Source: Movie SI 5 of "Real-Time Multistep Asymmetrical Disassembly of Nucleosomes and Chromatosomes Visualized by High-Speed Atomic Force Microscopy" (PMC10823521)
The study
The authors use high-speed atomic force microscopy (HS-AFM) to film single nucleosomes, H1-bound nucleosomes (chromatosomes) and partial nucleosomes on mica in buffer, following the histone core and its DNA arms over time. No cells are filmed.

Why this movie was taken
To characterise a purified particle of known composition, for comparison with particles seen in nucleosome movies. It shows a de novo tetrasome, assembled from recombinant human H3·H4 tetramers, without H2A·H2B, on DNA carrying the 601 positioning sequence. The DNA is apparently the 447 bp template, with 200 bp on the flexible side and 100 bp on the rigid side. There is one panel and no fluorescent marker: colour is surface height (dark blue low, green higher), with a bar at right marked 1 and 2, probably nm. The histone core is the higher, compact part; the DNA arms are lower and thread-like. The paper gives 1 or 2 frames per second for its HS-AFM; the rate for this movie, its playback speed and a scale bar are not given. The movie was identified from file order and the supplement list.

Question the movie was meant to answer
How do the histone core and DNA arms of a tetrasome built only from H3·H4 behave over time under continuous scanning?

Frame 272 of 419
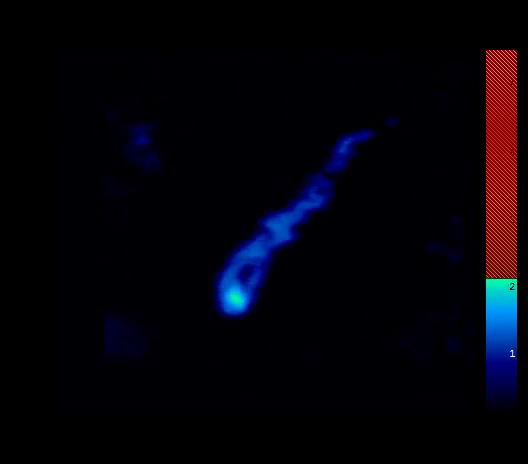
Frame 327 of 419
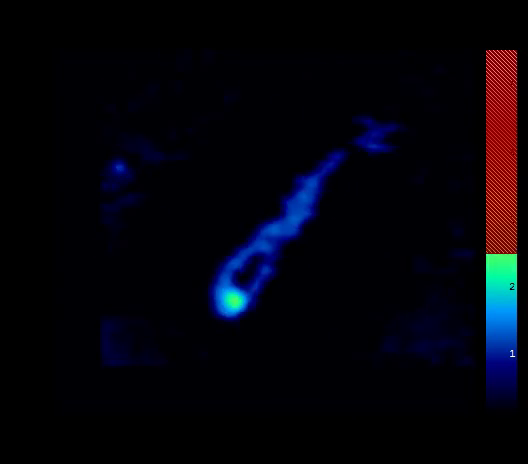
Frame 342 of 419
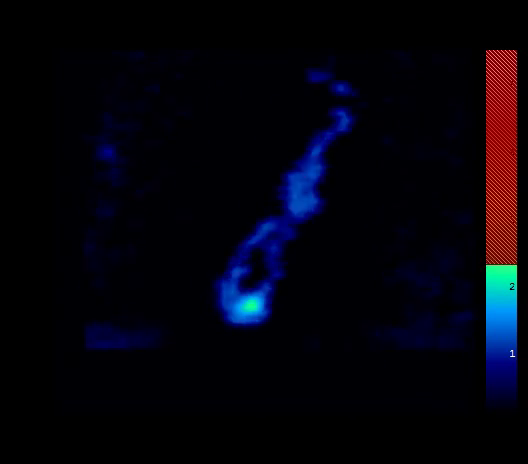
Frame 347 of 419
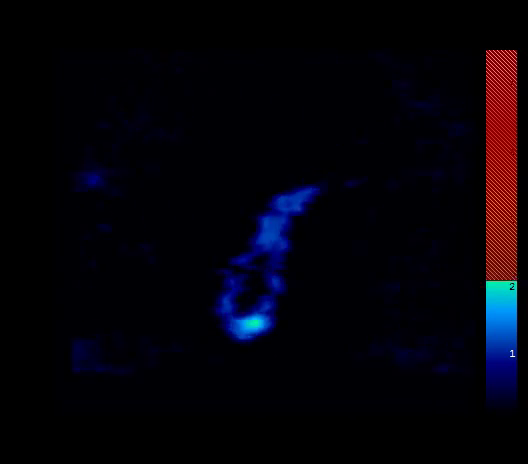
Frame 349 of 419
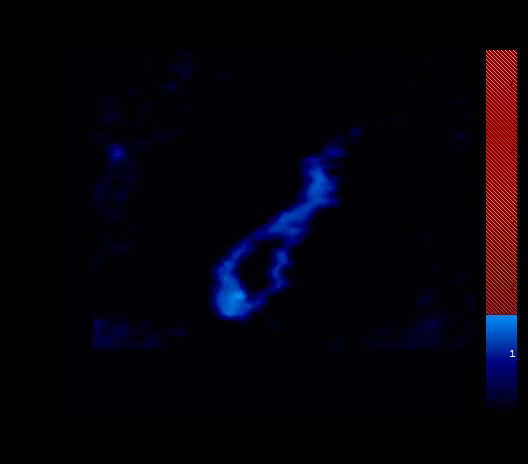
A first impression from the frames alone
Loosening looks one-sided: raised material stays along the longer arm while the shorter arm leaves as bare thin DNA. Frames: after the core shrinks, the strand on one side is repeatedly thick and raised next to the core and tapers away, while the other is thin and leaves abruptly from the base. At frame 275, with the arms apart, the raised tapered side continues into the longer arm and the thin side into the shorter one. Given the template (200 bp on the flexible side, 100 bp on the rigid side), the longer arm is probably the flexible side. Established: in full 601 nucleosomes the stiffer half tends to unwrap more easily. Inference: the same asymmetry may persist in a particle with no H2A·H2B, so it would come from the DNA and H3·H4. The notes describe loop opening but not this sidedness.

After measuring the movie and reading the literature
One DNA strand taller beside shrinking histone core
In one filmed H3·H4 particle the left DNA strand was slightly taller than the right one beside the histone core in 22 of 25 scans of the middle stage, but the bias began before the core shrank and its cause (core shape, scanning, or lopsided loosening) is untested.

The tests that would decide the cause come first, because they are missing: reversed 601, an end label, trace against retrace, a second open de novo tetrasome, and strand bias against core position. What follows concerns one molecule.

The particle is H3·H4 on 601 DNA, and its core loses volume in two falls that the authors plot (Fig. 2D). The first reader saw raised material along the longer arm after shrinkage, and bare thin DNA on the other side.

A difference is there. With repeated frames removed, leaving 169 scans, the left strand is taller 10 px from the core's edge in 22 of 25 scans between 284 and 346 and the right in none, by about 0.2 nm. The sign survives three core thresholds, and successive scans are nearly uncorrelated. In 4 of 4 open scans the left strand is the longer arm; elsewhere arm identity is assumed from continuity.

The description needs narrowing. The bias is present before shrinkage (29 v 4 of 48 scans in 131-258), and whether it grows depends on the threshold. Outside the open scans the right strand is also slightly raised. Some bias reaches 30 px from the core. After the second loss it is not significant at 6-14 px, yet a left bias remains at 18 px.

The cause is unsettled. I lean towards an elongated core on bent DNA running into one strand, consistent with the diffusion mapped in Fig. 3E,F. But the core is least elongated when the bias is clear, and not displaced to the left. With the core on the right, 392 has the right strand taller while 362 and 412 do not, so I do not claim that the taller strand follows the core. Scanning is a serious rival: X is the fast axis, the right arm leaves along it in the open scans, and the molecule never turns, although measured orientation effects are only about 0.1 nm.

Sequence-directed loosening remains possible. The long arm is longer in two late scans, but another late scan disagrees and end points are uncertain. The one other molecule measured, in SI 2, shows no difference. SI 6 has its arms closed.

The nearest opened papers are the source, which reports one-sided unwrapping for nucleosomes and diffusion for tetrasomes, and tweezers work in which inner DNA opens from both sides. What is left as new is a small strand-height difference in one molecule.

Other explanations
(1) Scan/geometry effect, about 30%. For: X is the fast axis; the right arm leaves near X in the open scans (-14 to 9 degrees) and the left nearly across it; the bias reaches 30 px from the core, and partly persists beyond 14 px after 347; the molecule never turns, so left equals one scan side. Against: orientation alone accounts for about 0.1 nm (0.74 nm at 0-15 degrees, 0.83 at 45-60; that test kept only points above 0.4 nm, so flickering DNA is underrepresented); near-core excess over far excess; loss of the near-core bias after 347 at two of three thresholds.
(2) Sequence-directed loosening, about 20%. For: long-arm identity in 4 of 4 open scans; the short arm is unchanged at 412 (117 px) while the long arm is longer (369 px at 412, 332 at 417). Against: one molecule, one 601 orientation, no end label; the bias precedes shrinkage; 0 of 1 repeat; the long arm is 268 px at 414 with the short one 162, and the total gain at 412 (about 90 px of 396) looks large for DNA released by a tetramer, so end points are unreliable.
(3) Undetermined mixture of these, about 7%. (4) Noise or duplicate frames, under 5%.

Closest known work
Nearest: PMC10823521 (source, opened): same molecule, core diffusion, arm angles, one-sided unwrapping of nucleosomes; left as new is only the small strand-height difference in this one molecule. PMC9388122 (opened, passages): on 601 the outer wrap opens first on one arm, but about 76 bp of inner DNA opens from both sides; differs by force and by showing no one-sided inner opening, which speaks mildly against the inference. PMC6582347 (opened, passages): 601 sequence orients hexasomes through H2A·H2B binding; not tetrasomes. PMC4623960 (opened, passages): tetrasome handedness flipping; no sidedness found. PMC8564334 (abstract only): tetrasomes near the 601 centre with AFM heights. Ngo 2015 (Cell): known only through citations in the papers above.

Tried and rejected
Annuli about the core centre mix core shape with strand height, so edge distance was used instead. Core long axis and core offset from the loop did not give the support that the core-shape reading predicts. Fast-axis orientation explains only about 0.1 nm. SI 2 looked one-sided by eye, but measurement did not bear it out. My first draft said the taller strand follows the core; 392 fits, 362 and 412 do not by the same measure, so that claim is withdrawn. Arm lengths at 412-417 are indicative only.

